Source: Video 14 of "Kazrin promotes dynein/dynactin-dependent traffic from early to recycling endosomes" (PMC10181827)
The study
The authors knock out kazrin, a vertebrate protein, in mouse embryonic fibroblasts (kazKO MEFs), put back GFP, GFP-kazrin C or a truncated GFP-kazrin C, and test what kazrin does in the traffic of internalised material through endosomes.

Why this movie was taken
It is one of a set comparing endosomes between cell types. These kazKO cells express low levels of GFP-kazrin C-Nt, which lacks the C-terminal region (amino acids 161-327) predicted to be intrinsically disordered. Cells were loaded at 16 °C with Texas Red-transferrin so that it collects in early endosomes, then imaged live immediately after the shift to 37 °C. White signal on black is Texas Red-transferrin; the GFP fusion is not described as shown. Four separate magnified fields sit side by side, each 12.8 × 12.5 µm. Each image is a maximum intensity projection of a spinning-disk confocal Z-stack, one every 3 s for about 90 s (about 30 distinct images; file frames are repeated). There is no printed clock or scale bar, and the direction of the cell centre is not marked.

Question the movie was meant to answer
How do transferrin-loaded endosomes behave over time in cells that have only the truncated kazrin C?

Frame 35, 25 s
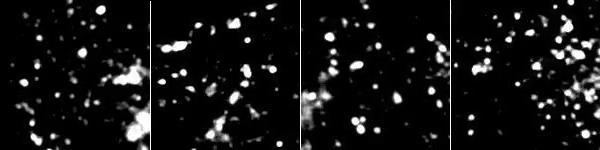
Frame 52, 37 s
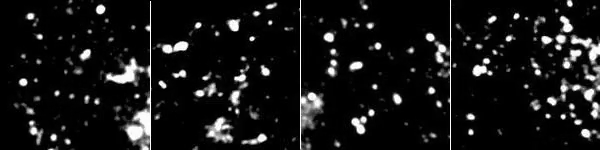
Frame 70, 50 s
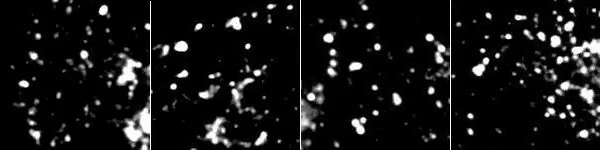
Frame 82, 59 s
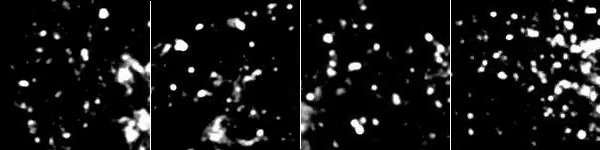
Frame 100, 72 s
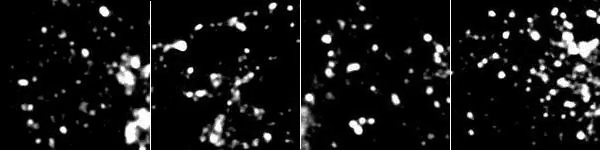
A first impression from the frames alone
Endosomes that part after contact often leave one bright and one dim partner. Seen: the second field's waisted pair has two bright lobes at about 36-41 s. One lobe then shrinks and dims while the other becomes large and round, and by 50 s a bright endosome stands beside a faint one. The upper-row body, a single bright body at about 31-44 s, later shows one bright and one dim lobe. The large fourth-field endosome also resolves into a brighter and a dimmer part at about 53-56 s. Established: transferrin receptor is membrane cargo that can be concentrated into part of an endosome before fission. Inference: some contacts may move transferrin unequally, either by transfer through a narrow neck or by sorting before fission, so a reversible contact need not be a failed fusion. The notes record the dim lobes one by one but not the shared pattern. Three selected cases, clipped brightness and projection limit confidence.

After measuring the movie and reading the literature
Uneven endosome pairs were mostly uneven before touching
Transferrin-loaded endosomes that touch and part often look like one bright and one dim partner, but across the contacts counted they were about as unequal before they touched, so this movie gives no evidence that contact itself moves cargo from one to the other.

The first reader saw transferrin endosomes touch and part as one bright and one dim body, and suggested that contact may divide cargo unequally. The appearance is real; the meaning is not supported.

The decisive test, unclipped signal of both partners before, during and after contact, cannot be run: the large bodies sit at the display ceiling and only a projection is available. My survey also misses one of the three cases, the upper-row body, at every threshold, so that case rests on direct measurement.

The three cases differ. In the fourth field the dim-to-bright ratio was 0.43-0.47 before contact and 0.44-0.61 after it, so that pair did not become more unequal, though its summed signal dropped as it parted. In the upper row the newcomer was already weaker (0.55-0.72), and later values scatter from 0.27 to 0.85, lower than before in 4 of 5 images. In the waisted pair, three bodies coalesce, two lobes last about 24 s, and a gap opens. The left body then dims over 10-20 s, from about 170 to 90, with small spots beside it, while the right becomes rounder but does not gain. Loss by budding, or a shift in depth, fits at least as well as transfer.

I then counted. Among 55 splits the median ratio was 0.40, and among 63 merges 0.38. Of contact sites followed from before to after, 6 of 15 were more unequal afterwards. Allowing three-body contacts, it was 11 of 24, 14 of 25, 12 of 19 and 8 of 15 at four thresholds, none significant, though the direction changed with threshold. Removing 30% of the dim partner's signal in the same pixels was detected each time; 20% was not reliably detected. This speaks against a common large loss by the dim partner in these four fields, not against small or rare transfer.

Comparison movies show unequal splits too, with no split-merge difference in 4 of 4. The GFP-kazrin C movie is a weak null, with few contacts and a 30% loss sometimes missed. I see nothing particular to truncated kazrin, but the samples are small.

The source paper plots only track length and speed from these movies. That reversible contacts change a vesicle's transferrin receptor signal is already shown with labelled compartments and knockdowns (PMC9359993). My inference is that unequal endosomes meet and separate, about 60% likely, with budding or depth adding to single cases. Low priority.

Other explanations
1) Unequal transfer through a neck (the first reader's idea), about 10% as the general pattern. For: A stays joined about 24 s and later one lobe is dimmer; A at thresholds 140 and 180 ends more unequal. Against: the partner gains nothing measurable, most dimming follows the parting, and there is no survey shift. Needed test: unclipped sum of both partners; cannot be run. The injected control removes signal from the dim partner and does not add it to the other, so it tests loss, not full transfer.

2) Loss by tubules or small vesicles from the dim partner (ordinary recycling): about 50% for A. For: elongation and spots of 20-30 beside it. Against: the spots are not traced to it and account for only part of the loss.

3) Depth or leaving the stack: about 25% as a contributor in A and B. For: projection, and B's dim lobe ranging from 59 to 137. Against: it does not explain inequality before contact. Cannot be tested without the stack.

4) Bleaching, under 5%: well-tracked bright endosomes lose 9-28% over the whole movie, too slow for these changes.

5) Repeated frames or compression, under 2%: repeats were removed and the changes last many images.

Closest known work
PMC9359993 (opened), FERARI and cargo adaptors: nearest. Same: vesicles dock, part, and gain or lose transferrin receptor signal during the contact in worms, with receptor transfer shown in mammalian cells. Different: compartments are labelled and knockdowns remove the change; here there is one clipped channel, contacts between unlabelled transferrin endosomes, and no average change. Left as new: nothing established; only one unexplained pair (case A). PMC9845747 (opened), a review of motor-driven endosome movement that treats fusion, fission and tubulation as ordinary; no unequal partners in the passages read. PMC10511057 (not opened; abstract): recycling endosomes approach, interact with and separate from early endosomes. PMC5179261 (not opened; abstract): transferrin receptor tubules and their fission.

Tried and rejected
Looked for a less-clipped copy in Video 11: only field 1 matches. Splits against close neighbours looked significant (p=0.011), but merges are equally unequal, so this is who meets or what the event filter selects. A first list of 32 contacts counted one flickering pair many times, so it was reduced to one per site. The synthetic power estimate in a check assumed too little noise and is not relied on. My first draft said that A changed in one 3 s step; the numbers show slower dimming after the gap opens, and this is corrected. Re-running at four thresholds with three-body contacts still misses B. Some tracks in a check drifted off their endosomes and are not used.

